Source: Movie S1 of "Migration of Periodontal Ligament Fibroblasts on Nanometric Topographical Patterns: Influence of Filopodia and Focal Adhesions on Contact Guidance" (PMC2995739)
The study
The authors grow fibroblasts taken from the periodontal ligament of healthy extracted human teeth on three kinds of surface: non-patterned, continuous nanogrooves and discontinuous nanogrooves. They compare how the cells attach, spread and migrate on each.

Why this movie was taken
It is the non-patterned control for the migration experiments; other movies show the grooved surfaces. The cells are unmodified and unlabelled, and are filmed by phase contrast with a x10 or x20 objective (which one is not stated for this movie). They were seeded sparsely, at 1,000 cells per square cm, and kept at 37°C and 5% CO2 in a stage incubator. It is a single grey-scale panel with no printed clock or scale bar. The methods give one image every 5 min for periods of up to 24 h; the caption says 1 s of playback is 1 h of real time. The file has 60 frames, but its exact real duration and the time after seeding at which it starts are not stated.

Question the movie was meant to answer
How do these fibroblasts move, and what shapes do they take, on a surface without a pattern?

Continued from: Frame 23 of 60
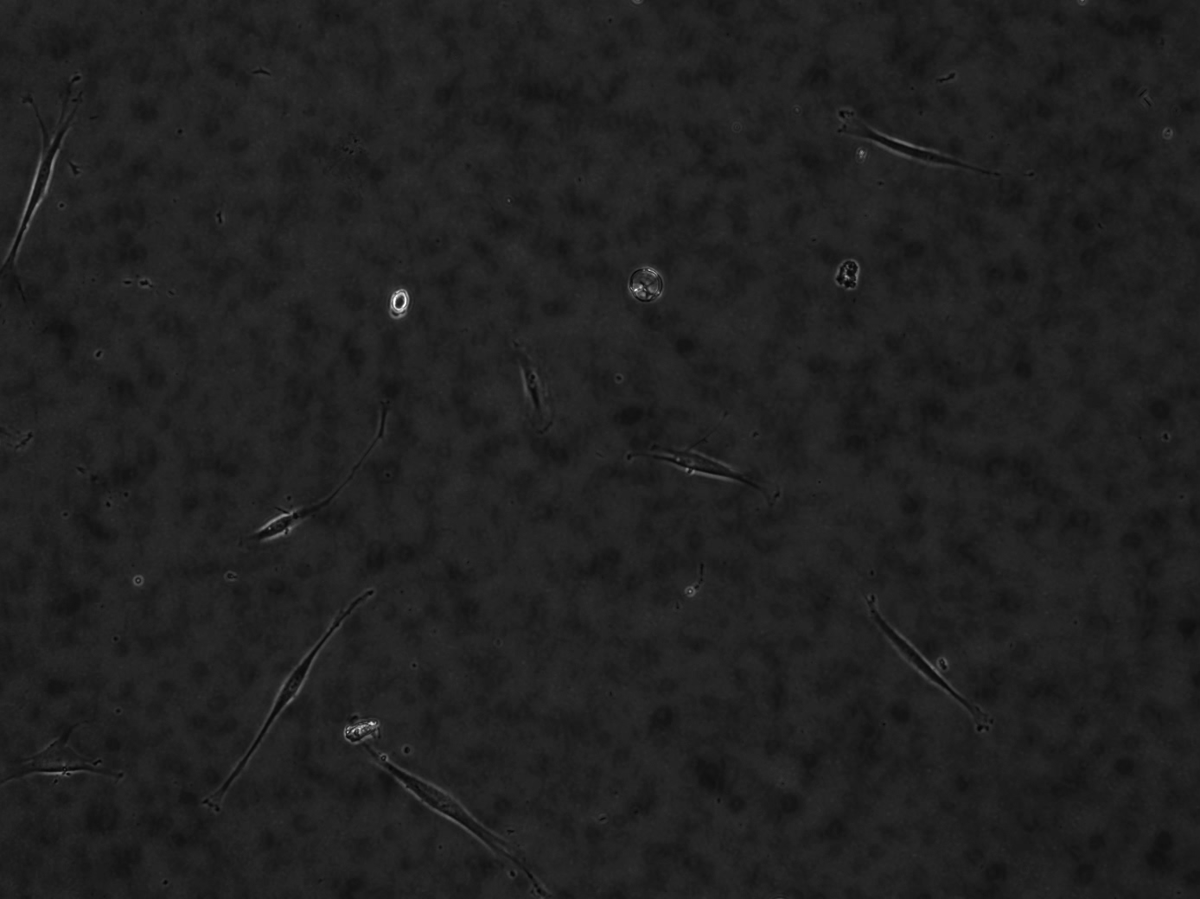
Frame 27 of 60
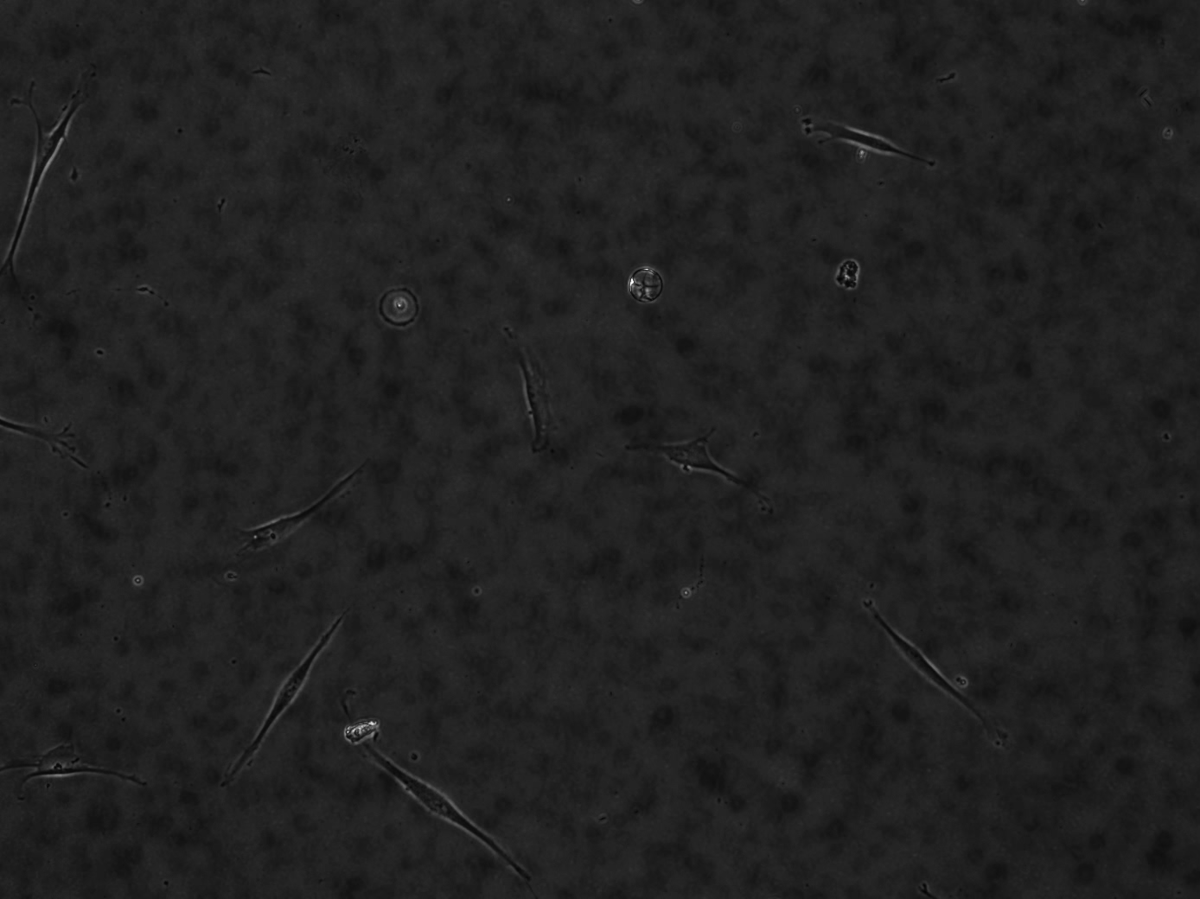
A compact round fibroblast, upper left of centre, is now spreading almost equally in all directions. Its bright, thick body flattens as a thin, ring-edged skirt widens into a disc. Actin is probably pushing outward around the whole rim while new adhesions hold it down, before any axis is chosen. Its late start shows that a cell can stay round for long and still be able to attach.

The spindle left of centre flattens its body and reopens its lower end into a ragged front, while the long process, after one small advance, withdraws steadily; losing one end's adhesions did not decide the contest.

The cell near the top does travel: its tail releases within one frame step, the body thickens, then the front advances. The longest bipolar cell briefly extends its lower end, then shortens from both ends. The reset cell reopens a flank and becomes three-pointed again. A fine process starts to grow out beside the granular body, and at the left edge another cell sends in a process that branches at its tip. The vesicle-filled round cell above the centre now holds about four large vesicles where it began with many small ones, so its vacuoles are fusing.

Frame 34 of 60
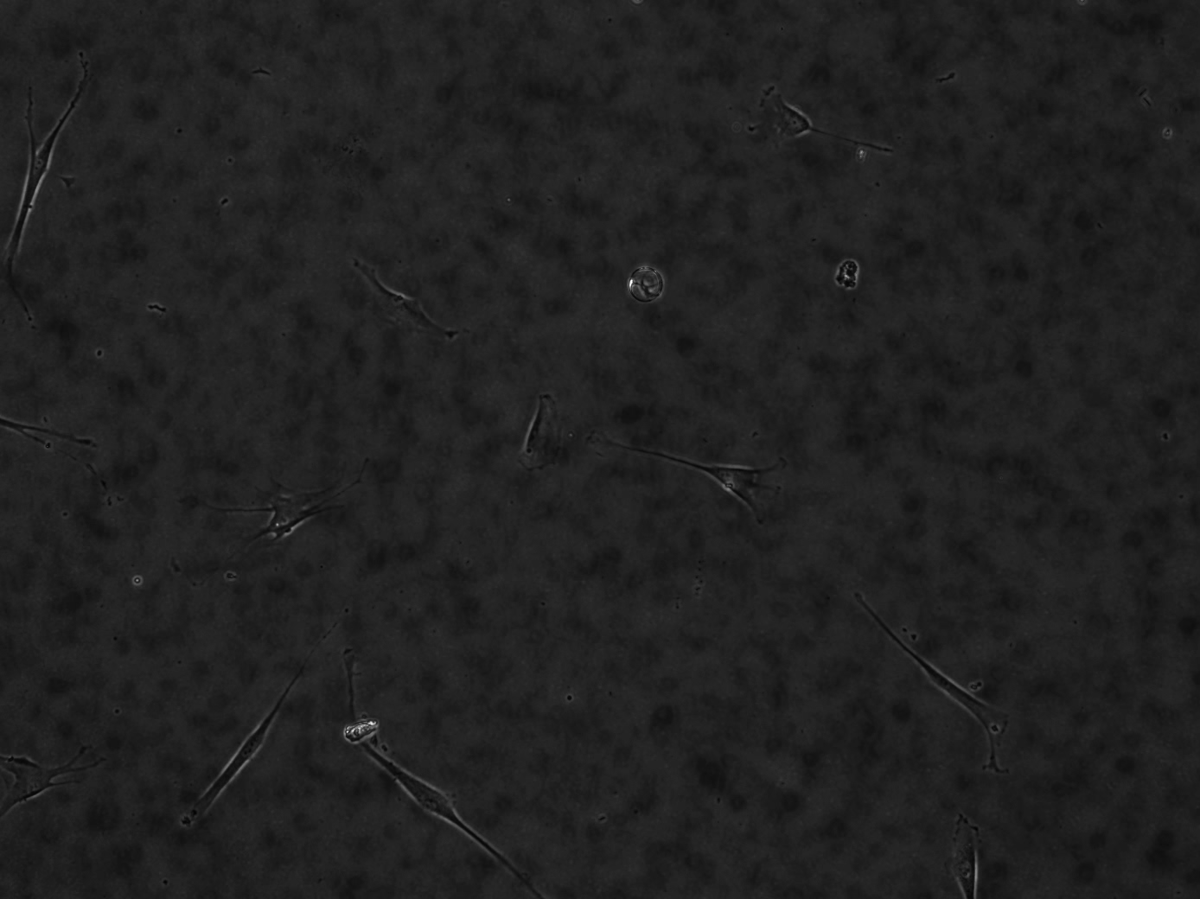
The late-spreading fibroblast, upper left of centre, now breaks the symmetry of its disc, and its edge chooses an axis before its body does. The body first rounds back, bright and thick, while a faint rim persists. The rim then resolves into two protrusions on opposite sides, and within a couple of frames the body flattens between them into a thin spindle. The earlier spreading cell took a similar route. Probably adhesions survive best at two poles, and actomyosin tension aligns between them without any groove.

That earlier cell now loses its long upper tip and shortens, opening a broad lamella at the other end. The cell near the top travels, its body following a new fan and drawing out a thin tail. The reset cell fans out at one end while its opposite tip advances steadily the other way, so much of its movement becomes stretch. The spindle left of centre abandons its single axis for several arms. The process beside the granular body grows steadily longer behind a small fan at its tip, so it is an active protrusion, probably from the cell lying under that body. That cell keeps its far arm stretched, but its nucleus creeps back a little toward the granular body.

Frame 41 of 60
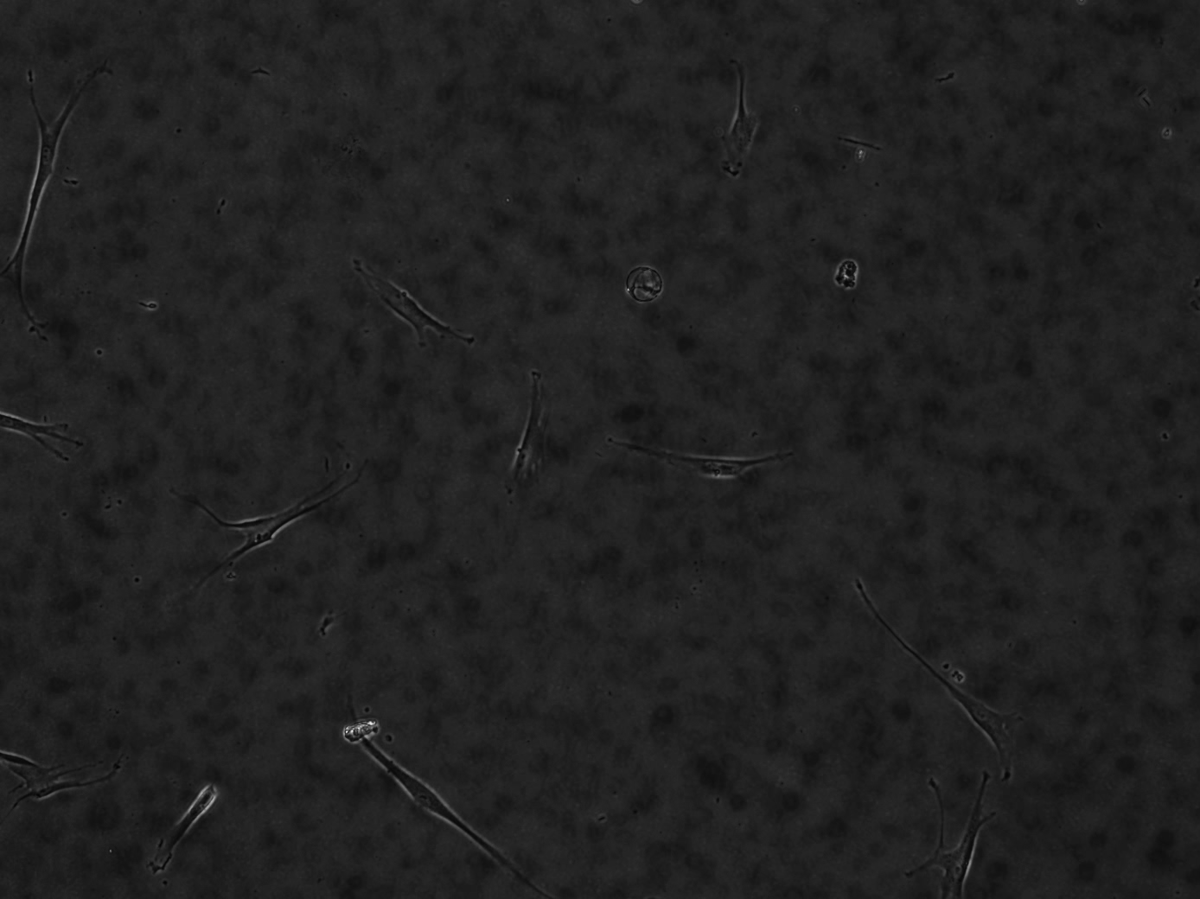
The fibroblasts are now detaching by sudden release, and some leave part of the tail behind. The lower-left spindle advances its lower tip while its opposite process thins, beads and slowly shortens. Within one frame step that process recoils, leaving a short, bright, thick body that keeps moving toward the lower end. Actomyosin tension probably outlasted the rear adhesions. In the same step the process above the granular body, whose fanned tip had grown out close to that retreating tail and bent toward it, breaks, leaving a stub and a fragment near where its tip was. The coincidence could mean the two cells were pulling on each other, but no link between them can be seen.

The cell near the top rounds into a many-armed form while a thin tail still holds it, then breaks that tail, leaves a remnant and re-polarises almost at right angles to its old axis. The reset cell loses its fan abruptly and becomes a straight-edged spindle. The many-armed cell left of centre resolves into three, with a taut concave edge between two. The earlier spreading cell lengthens again at both ends.

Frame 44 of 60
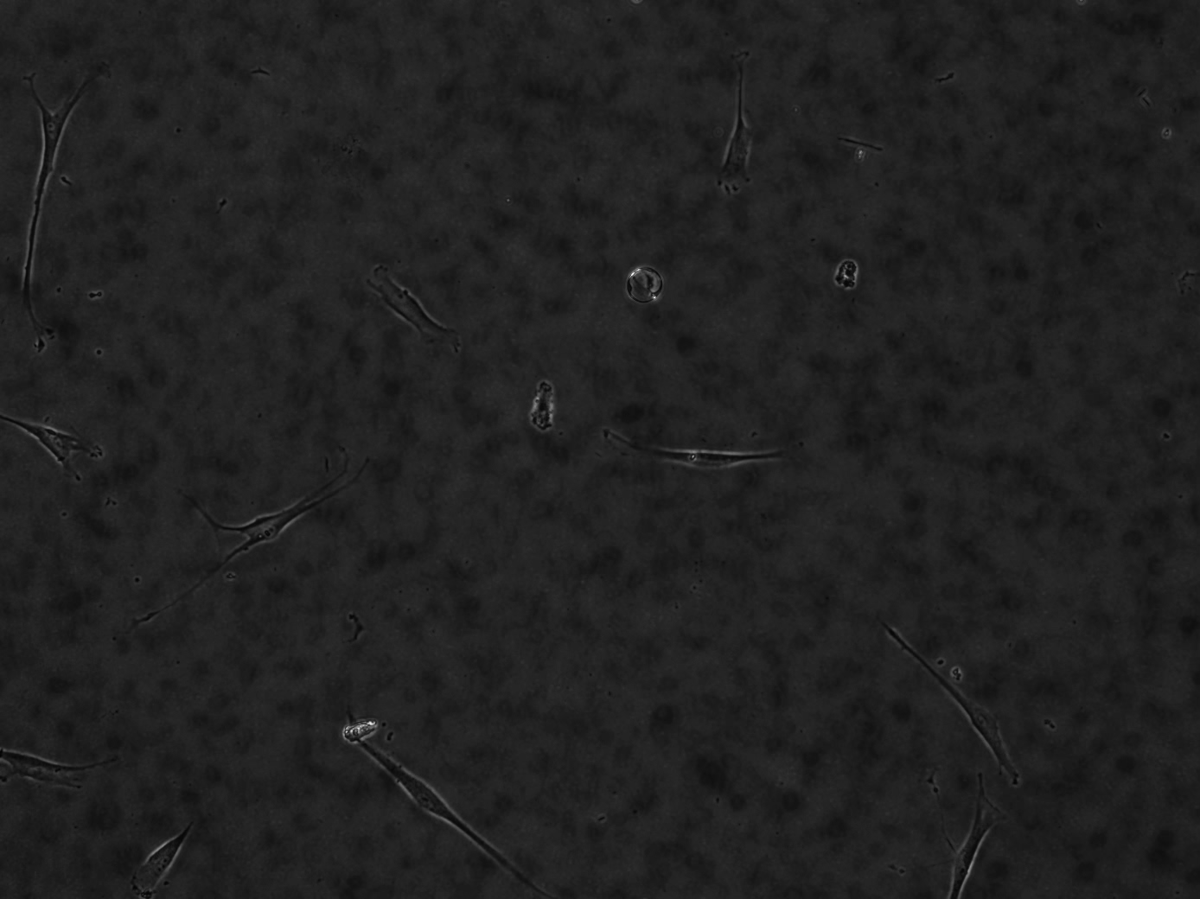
The earlier spreading cell, just left of centre, abruptly collapses: its lower end thins and trails off faintly, then within one frame step the whole cell pulls up to its upper end as a short, rough-edged, granular body. Sudden loss of the lower adhesions under actomyosin tension fits the speed. The knobbly surface differs from most of the smooth-haloed recoils before, so contraction is probably also driving blebbing; early death or rounding before division remains possible, and this frame cannot decide.

The lower-left cell re-flattens after its recoil and moves on toward its lower end. The three-armed cell extends one arm steadily while its body stays put, so it stretches rather than travels. The slender cell at right draws its tail in gradually, showing that release need not be sudden. The bottom-right cell loses an arm and leaves a tip remnant, while its upper arm overlaps the slender cell's lower tip without either withdrawing at once.

The fragment above the granular body shifts and bends, so it is not firmly anchored; it may be held by a strand too fine to see, or be a still-active scrap of cytoplasm.

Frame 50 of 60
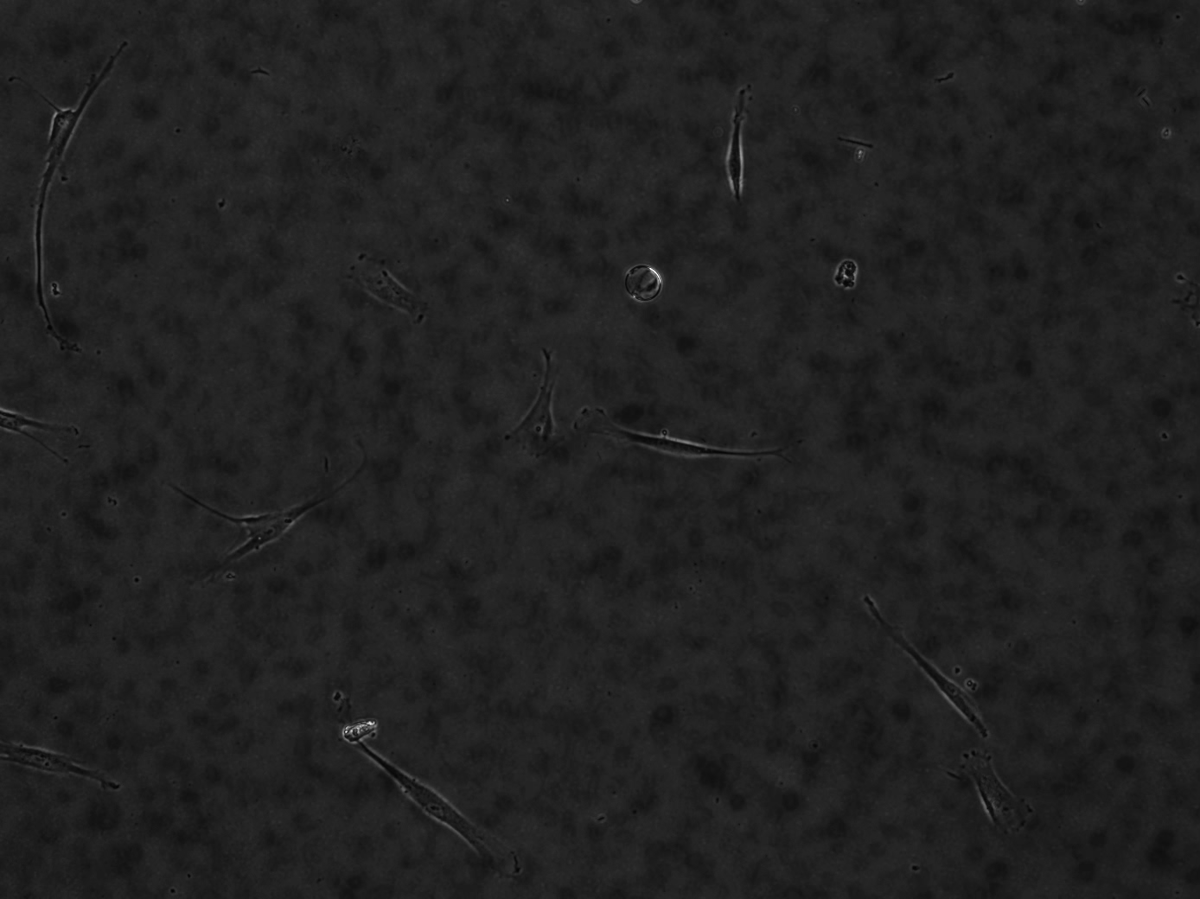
The fibroblast just left of centre is recovering from its collapse, so early death or mitotic rounding is now unlikely. It flattens step by step, fans out at its lower end, then draws that margin into two points around a concave edge while its upper tip lengthens. Its knobbly surface was probably a transient effect of strong contraction.

At lower right, one cell recoils up against the slender cell's lower tip. Two frame steps later the slender cell loses that tip and then extends its opposite end. This reversal could be contact inhibition of locomotion, which in fibroblasts includes contraction of the edge that meets the other cell (PMC4761371), but lone cells here recoil too: the late-spreading cell suddenly loses its lower end and flattens into a broad oval at the other, and the cell near the top abruptly shortens from both ends.

The two-forked bipolar cell at the upper left, which has grown into the longest in view, thins one fork arm to a fibre as the other extends. The fragment moves down toward the granular body, with a fine strand visible between them, so it is probably still tethered and being drawn in.

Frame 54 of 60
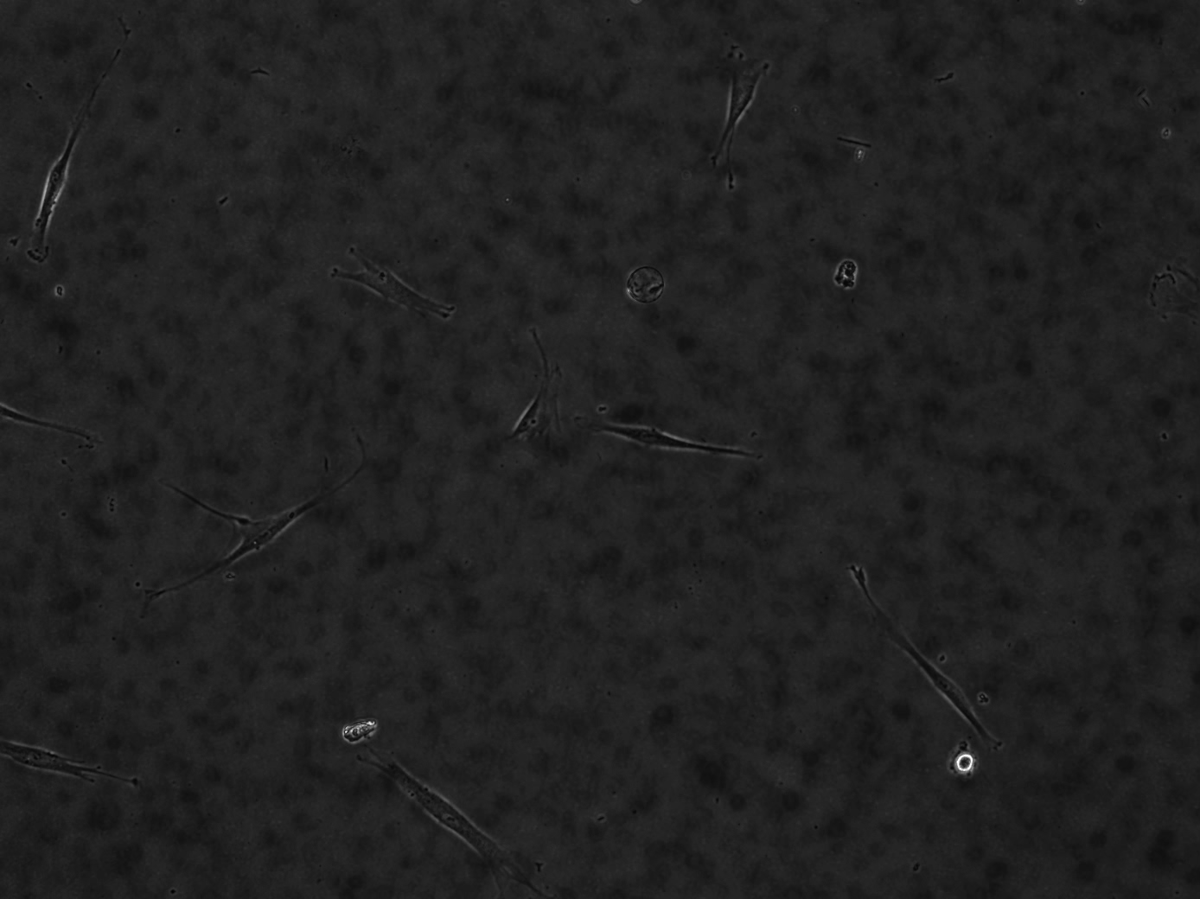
A fibroblast at lower right gives up its spread shape within one frame step: still flat and elongated, it then becomes a small, ring-bright sphere at its upper end, next to the slender cell's tip. It has probably lost nearly all its adhesions under actomyosin tension, though mitotic rounding or early death would look the same here. The slender cell does not flee: its upper end advances, but its lower tip also pushes back toward this neighbour, which weakens my contact-inhibition reading.

The upper-left forked cell ends its stall, shifting its body down just before its lower process recoils sharply and its side fibre is lost. The cell near the top collapses to its upper end, then re-spreads with two points at each end. The late-spreading cell draws out along its existing axis, and the lower cell lets go near the granular body as its far front advances. At the right edge a new cell pushes a broad, ruffled fan into view.

The vesicle-filled round cell loses its bright edge as its last large vesicles merge and dim. Its outline keeps the same size, so it is not spreading and is probably dying.

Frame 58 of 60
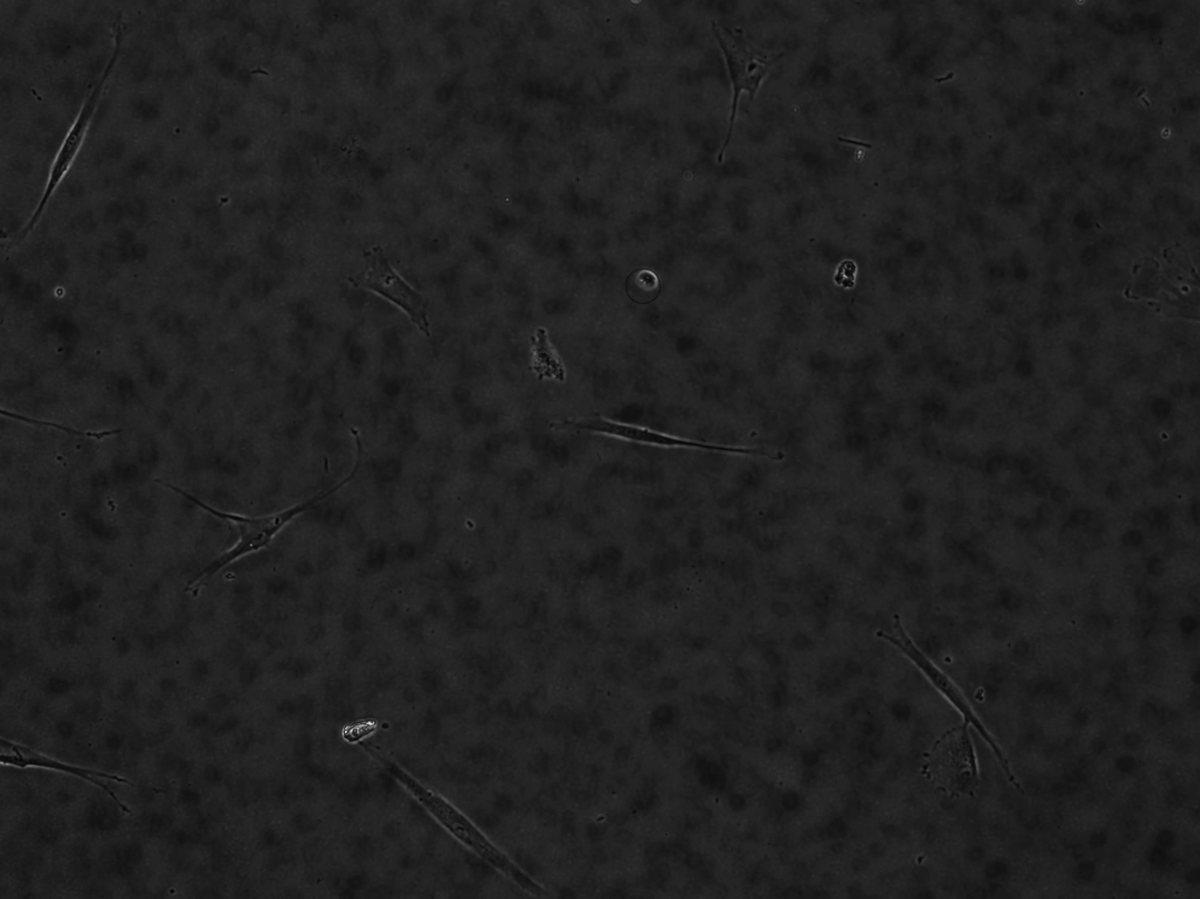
The lower-right fibroblast's collapse proves reversible, which argues against death; no division is visible before it re-spreads, so mitotic rounding is also unlikely. The bright sphere turns granular within one frame step, flattens into a scalloped disc, then fans out from a narrow stalk against the slender cell. Actin is probably protruding along its free rim. The slender cell gradually draws in its upper end while its lower tip pushes past this neighbour, further weakening contact inhibition.

The cell just left of centre shifts its body upward, then collapses again, within the last frame step, into a knobbly body at its upper end. The reset cell's tip had come close to its lower flank, so repulsion is possible, but no contact is resolved and its first collapse came with that tip well away. The three-armed cell's lower arm draws back, the upper-left bipolar cell moves its body up again, and the fan at the right edge keeps advancing.

The vesicle-filled cell loses its compartments within one frame step, leaving a small, brightening body off-centre inside a thin, smooth ring of unchanged size. That is unlike the late spreader's ragged, changing rim, so the ring is probably a swollen membrane round a shrunken, dying cell. Vacuole fusion ending in membrane rupture is known elsewhere as methuosis (PMC3118192); viability is not reported here.

